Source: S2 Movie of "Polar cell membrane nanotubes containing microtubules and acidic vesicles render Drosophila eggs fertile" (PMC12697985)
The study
The authors use fly genetics, live imaging and immunostaining to study the polar cells in late oogenesis. These are two specialised follicle cells at the centre of the border cell cluster, which lies near the oocyte after its migration. The authors ask what these cells do while the micropyle, the sperm entry structure of the eggshell, is being made.

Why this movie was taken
It is part of the basic description, with no drug or knockdown. It shows a cultured stage 12 egg chamber of genotype upd-Gal4; UAS mCD8-GFP. The membrane marker mCD8-GFP (green) is driven in the polar cells; the grey image is transmitted light (DIC according to the text). There is one panel, a tilted field with black corners. Scale bar 20 µm. No clock is printed. The caption gives a total of 5 hours, played at 5 frames per second; the methods give one frame every 2 min, which for 121 frames would be about 4 hours, so the exact interval is unsure.

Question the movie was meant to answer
Does the shape of the polar cells change over time at this stage, and if so, how?

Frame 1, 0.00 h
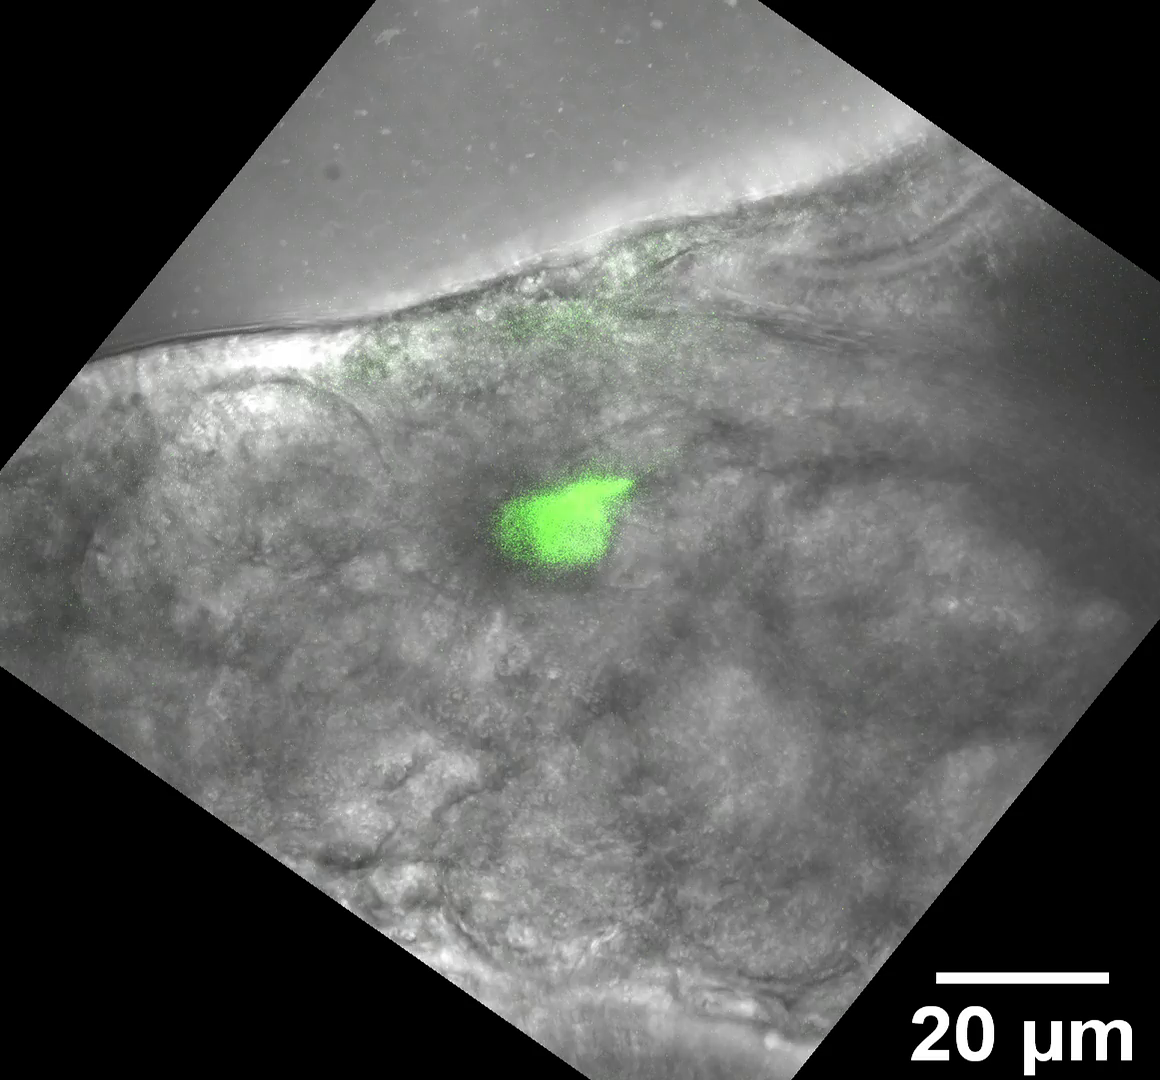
Two polar cells sit at the core of the border cell cluster, which by stage 12 has finished migrating between the nurse cells and lies at the anterior of the oocyte. Polar cells are known as the source of Unpaired, the JAK/STAT ligand that recruits border cells, which is why upd-Gal4 marks them. Later the border cells, together with centripetally migrating follicle cells, secrete the vitelline and chorionic layers of the micropyle, a cone pierced by a channel for the single sperm. Something must keep that channel open while eggshell is laid down around it, so the question is whether the polar cells stay a passive core or change shape.

At the start the pair is compact: mCD8-GFP fills a body about 11 µm across, too bright to resolve the boundary between the two cells. The pair is already polarised, since one side tapers into a short point a few micrometres long. This could be an early process or a shared apical tip, and a single frame cannot tell whether it is growing. The unlabelled border cells presumably surround the pair, and large rounded outlines nearby are probably nurse cells. Weak, diffuse signal near the chamber surface is probably low-level expression or autofluorescence in the outer follicle cells.

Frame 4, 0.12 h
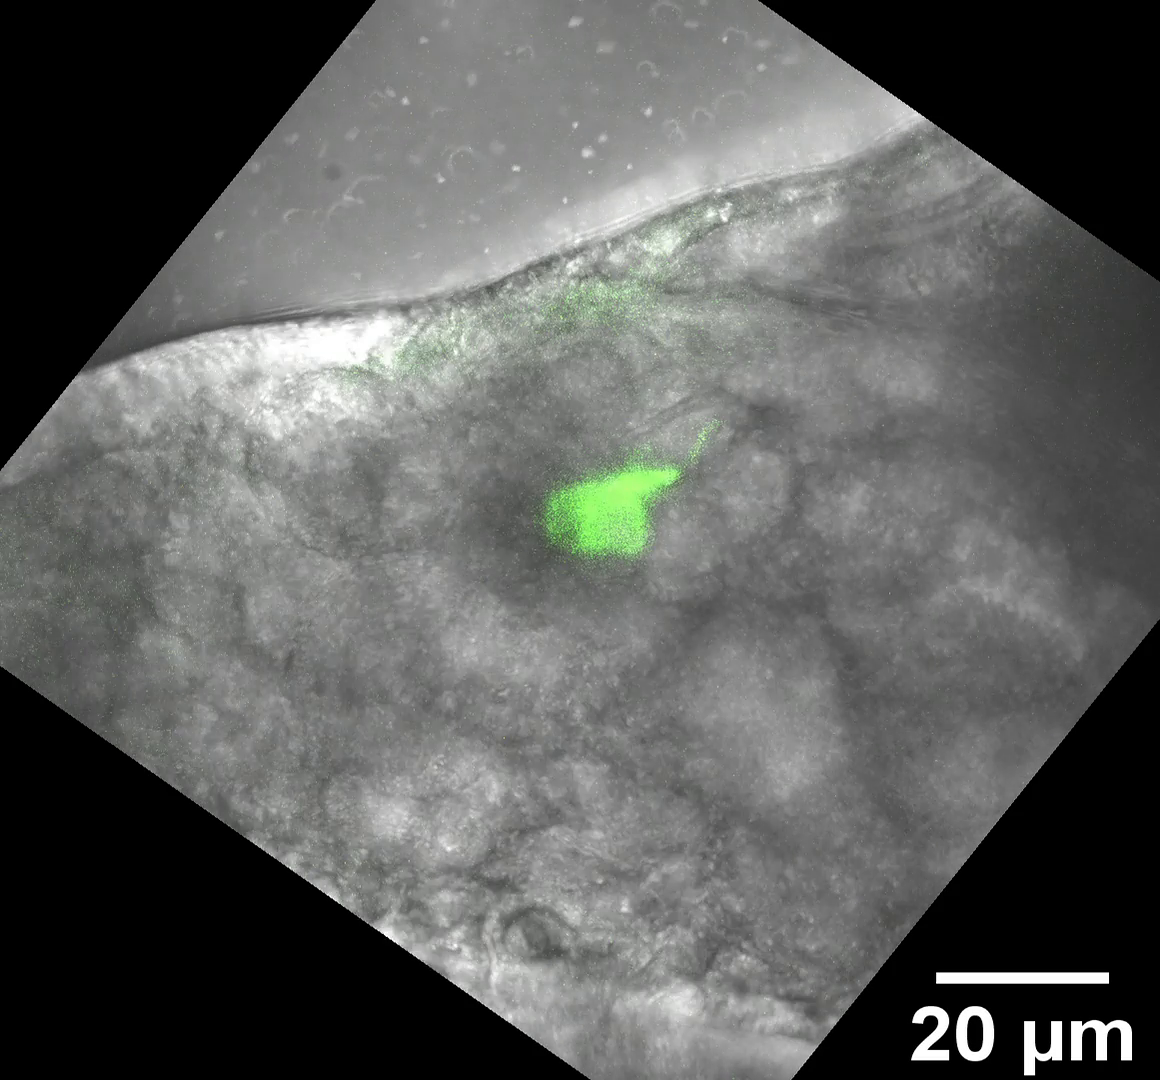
The polar cells carry a process much longer than the short point first suggested. A thin mCD8-GFP-labelled thread now runs beyond the tapered tip, ending about 7 µm past it, so the taper is probably the thick base of a slender protrusion. The thread shows near full length within one frame and then barely lengthens, and a faint trace was already there at the start. It has therefore more likely come into the focal plane than grown out in minutes. The dim gap between tip and thread is probably a stretch lying out of focus. The taper itself has become slightly longer and more distinct, which could be real extension or a change of focus.

The pair has also shifted about 5 µm toward its tip side, but the weakly labelled surface cells moved much the same way. The whole chamber is probably moving, rather than the polar cells migrating. A thin, membrane-bounded process could shape a narrow channel, but its target is not identifiable yet.

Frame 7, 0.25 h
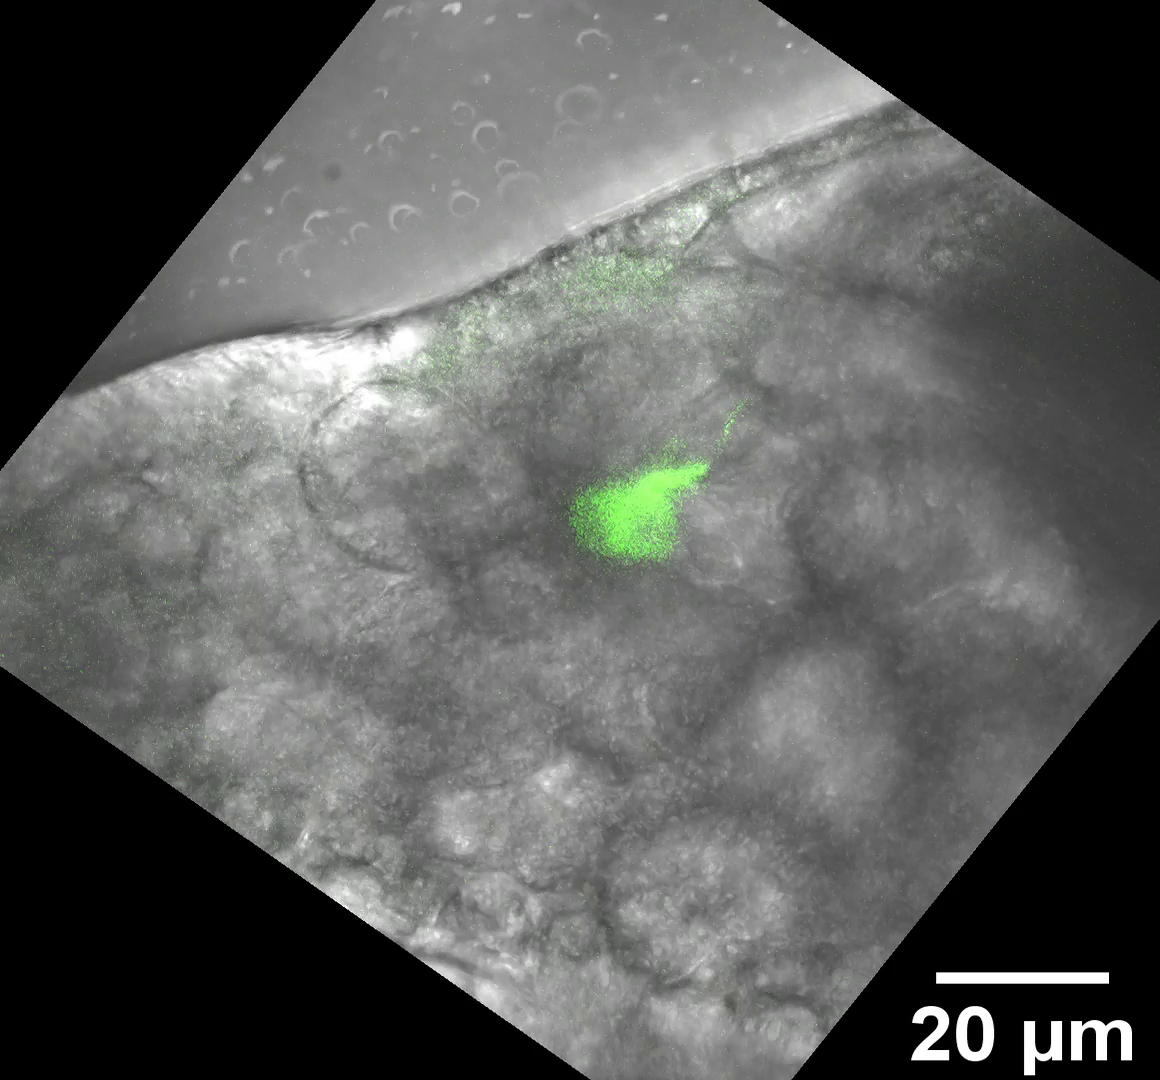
The polar cells keep their polarised shape, with a compact body, a thick taper and a slender process, so the process is a stable structure over these minutes, not a transient filopodium. The mCD8-GFP-labelled thread persists in every frame and now reaches about 9 µm past the taper instead of 7 µm. Part of that gain may be focus, so growth is not established. The thread's far end moved with the weakly labelled surface cells, while the body moved less in that direction. The process could be anchored to surrounding tissue and slightly stretched, though tilting of the chamber would look similar.

Faint signal persists beside the base of the taper, possibly an out-of-focus process from the second polar cell. The body's lower part looks dimmer, and large round, granular profiles have become clearer elsewhere, which fits a changing focal plane. Some of these are probably nurse cell nuclei: by stage 12, nurse cells have typically emptied most of their cytoplasm into the oocyte.

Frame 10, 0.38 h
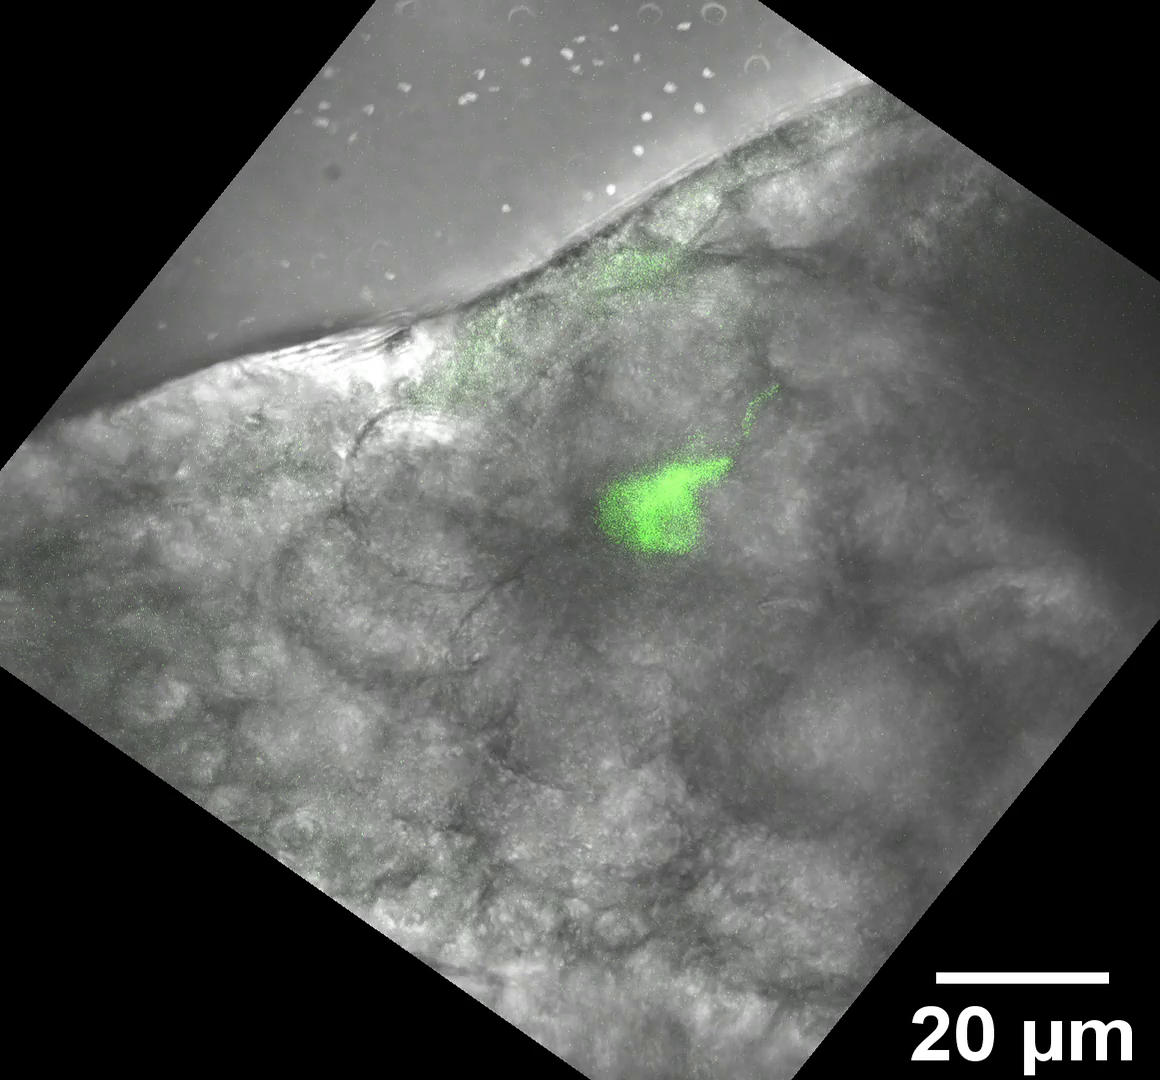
The polar cells keep their compact body, thick taper and thin process, and over these minutes the process changes shape more than the body does. The mCD8-GFP-labelled thread now ends about 10 µm past the taper, against 9 µm before, and its previously straight outer part bends as it leaves the taper. That gain is small enough to be focus. A bend argues against the taut, stretched tether I suggested earlier. The process more likely follows a path between neighbouring cells, although its surroundings are not resolved.

The body and thread shift together by about 3 µm, as do nearby unlabelled cell outlines, so the tissue is still being carried along rather than the polar cells migrating. The thread's end moves further than the weakly labelled surface cells, which weakens the idea that it is anchored to them. A dimmer patch persists in the body, perhaps a nucleus excluding the membrane marker. The granular profiles elsewhere blur as thin cell borders appear, so the focal plane is still changing.

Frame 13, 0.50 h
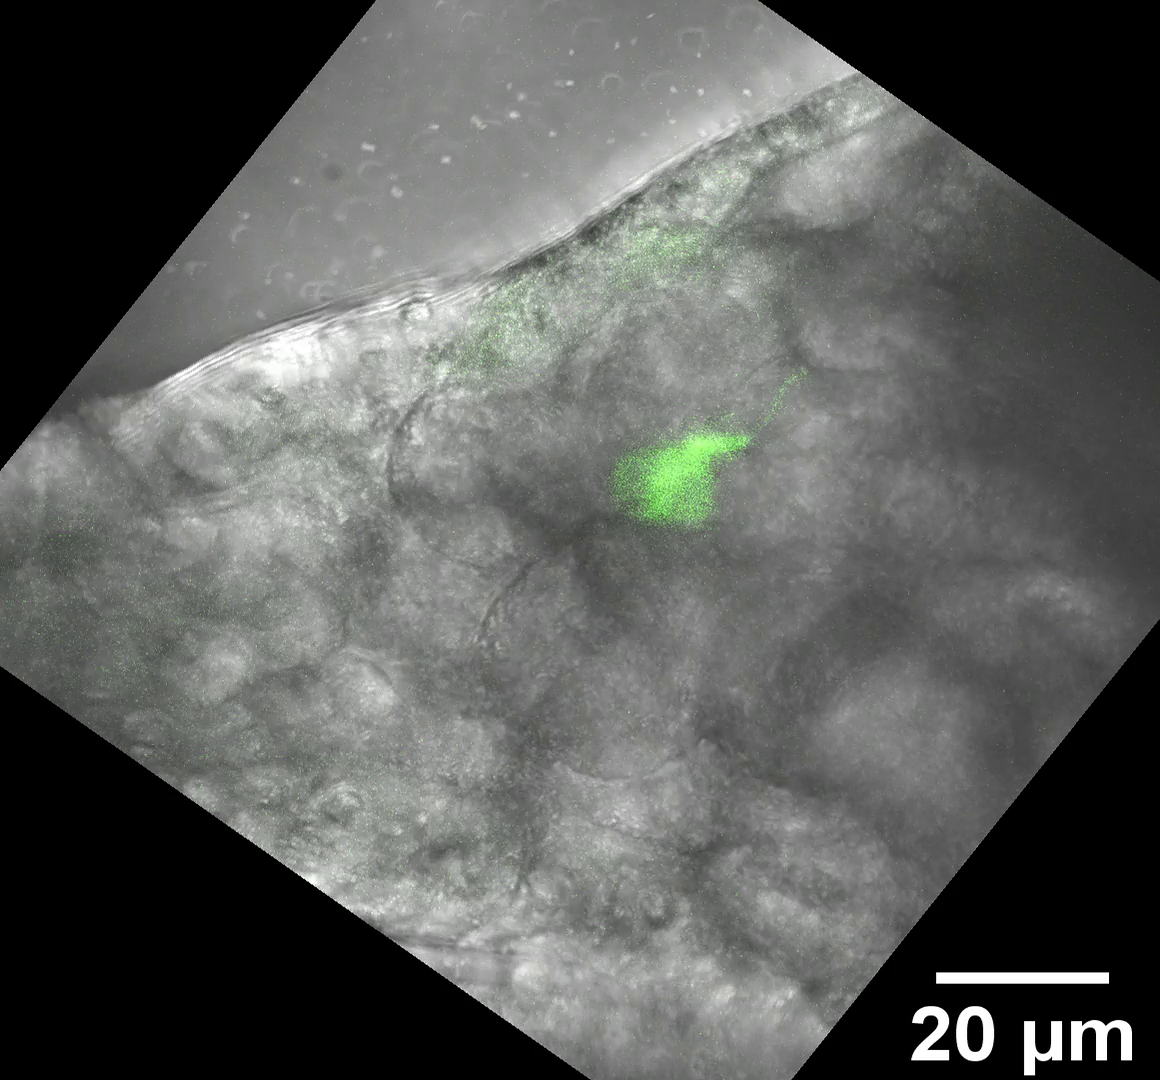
The polar cells hold their shape over these minutes: a compact body about 12 µm across, a thick taper and a slender process. The mCD8-GFP-labelled thread still ends about 10 µm past the taper, so the earlier gains in length have not continued and there is no sign of steady outgrowth. The thread has dimmed, most simply because it is partly leaving the focal plane. Its inner part lies straighter against the taper, but the outer few micrometres stay bent toward the oocyte side in every frame. The bend is therefore a lasting feature, which still speaks against a simple taut tether and suits a process that follows the contours of its neighbours.

The thread's end now lies close to a dark boundary between large rounded profiles, probably nurse cells. That fits a process following a gap between neighbours, though depth is unresolved. Body, thread and surface cells all shift about 3–4 µm in a similar direction while the chamber outline changes, so movement or tilting of the whole chamber still explains the displacement better than polar cell migration.

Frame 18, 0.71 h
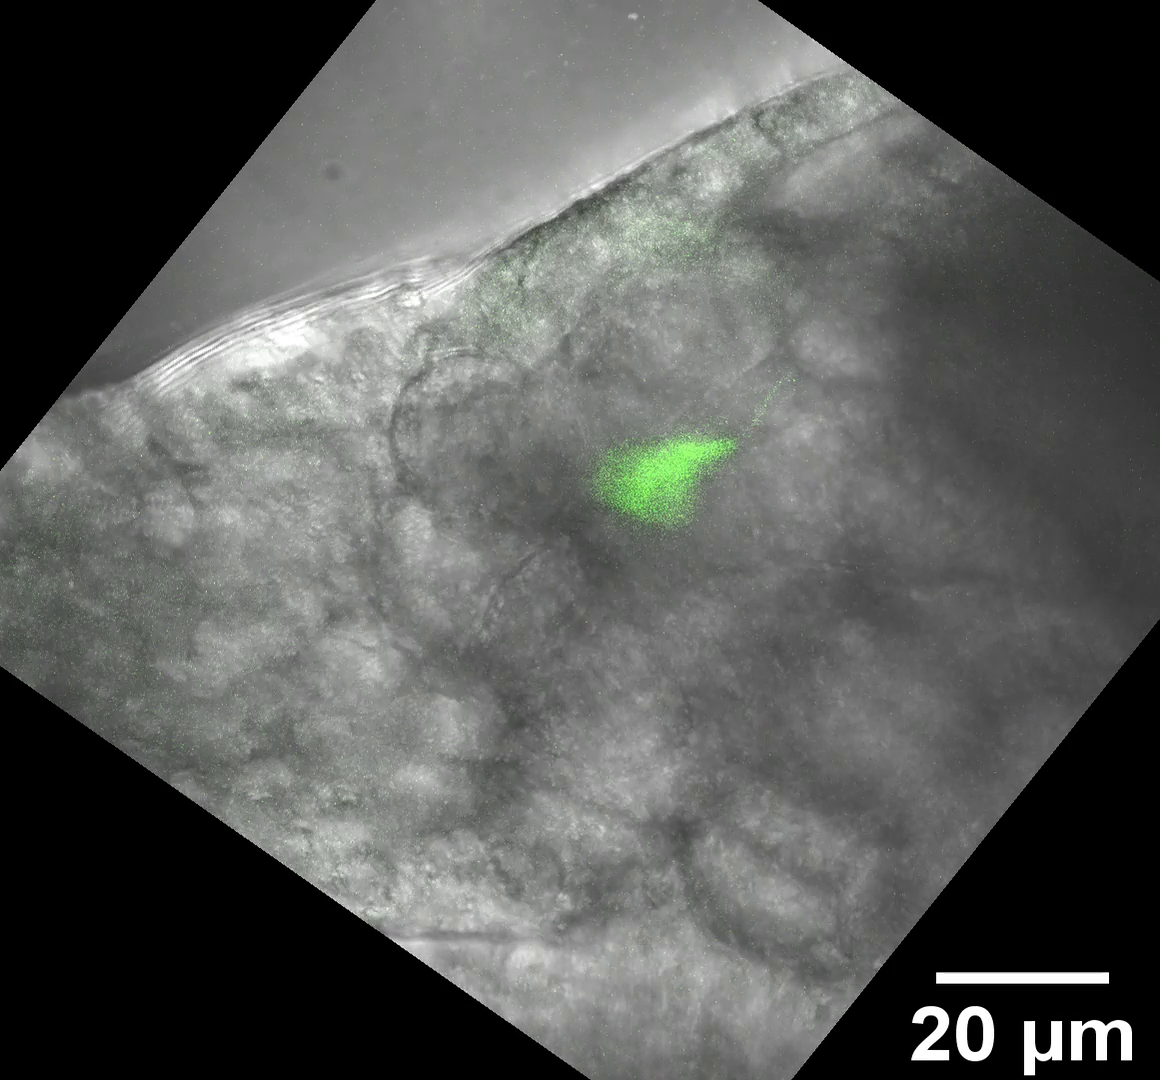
The polar cells keep their polarised form without lengthening. The process still ends about 10 µm past the taper, and body and taper together measure much the same as before. The body now slopes more smoothly into the taper, and the notch beneath it is shallower. The pair may be reshaping slightly at the base of the process, but a different optical slice through it would look the same. The mCD8-GFP-labelled thread nearly disappears early in the interval and is faintly visible again at the end along the same path. That favours a persistent process moving in and out of focus over one retracting and regrowing.

The pair drifts slowly, about 2 µm away from its tip side, and the thread's end follows by about 1 µm, so its earlier movement toward the tip was not sustained migration. Meanwhile a curved border between the pair and the surface cells becomes a fuller arc, probably a nurse cell or its nucleus entering focus rather than newly forming.

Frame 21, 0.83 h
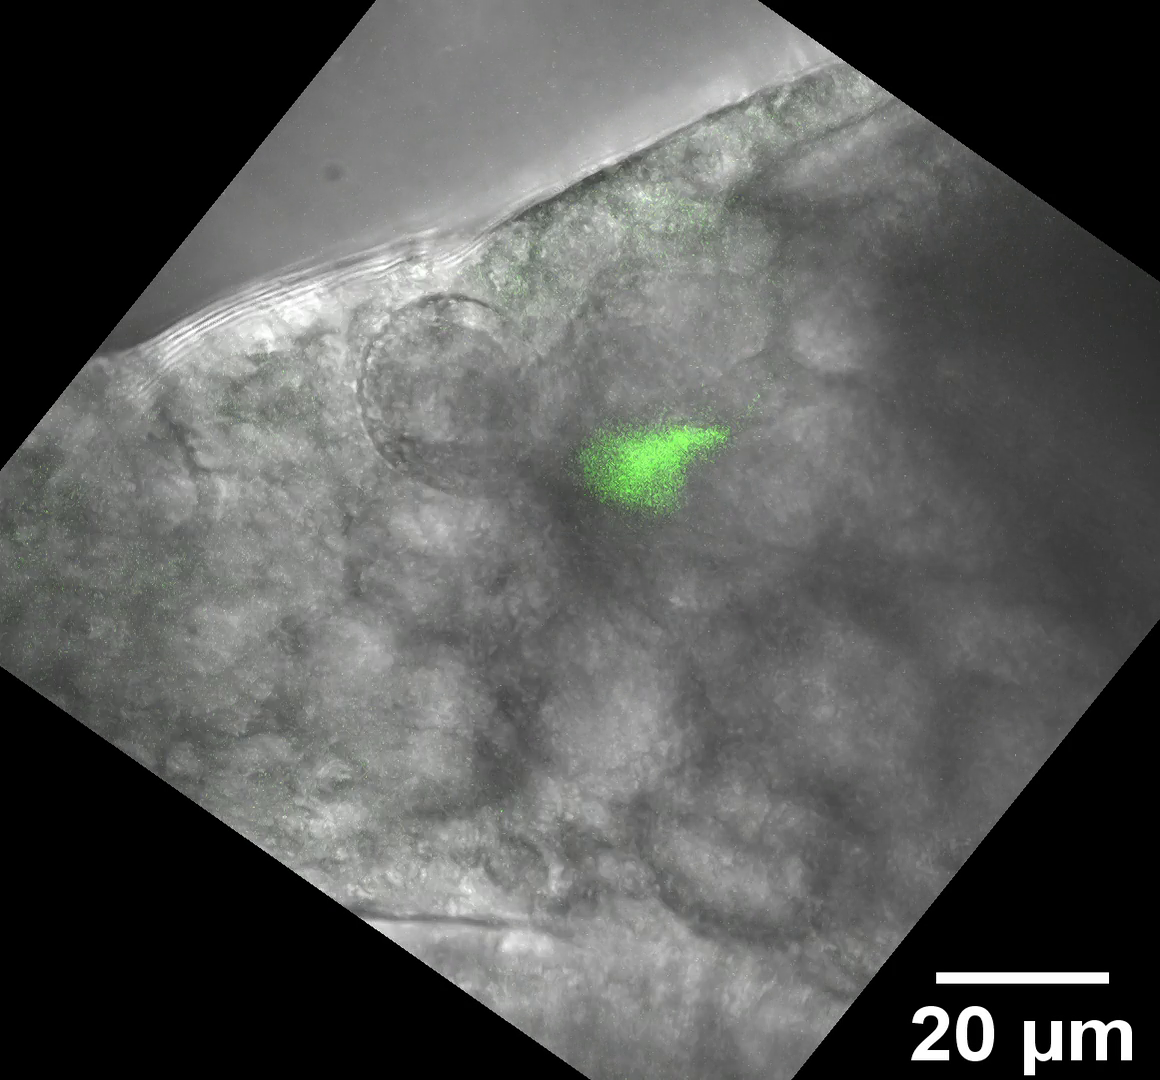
The polar cells keep their compact body and thick taper, with no convincing elongation: from the back of the body to the taper tip they span about 17 µm, within a micrometre of before. The taper looks slightly more slender, but a different optical slice could explain that. The mCD8-GFP-labelled thread fades to scattered points, still along its former path. These points reach about 8–10 µm past the taper within the interval, so the thread has dimmed without clearly shortening, and loss of focus is likelier than retraction.

The pair moves another 2–3 µm away from its tip side and toward the chamber surface, while the surface and nearby unlabelled tissue also shift, so passive transport remains the best explanation. The curved border beside the surface cells now closes into most of a circle about 22 µm across, with a granular rim. This strengthens the reading of a nurse cell nucleus coming into focus. Nurse cell nuclei are known to stay behind after cytoplasmic dumping (PMC8228772), so the polar cells probably still lie next to nurse cell remnants.

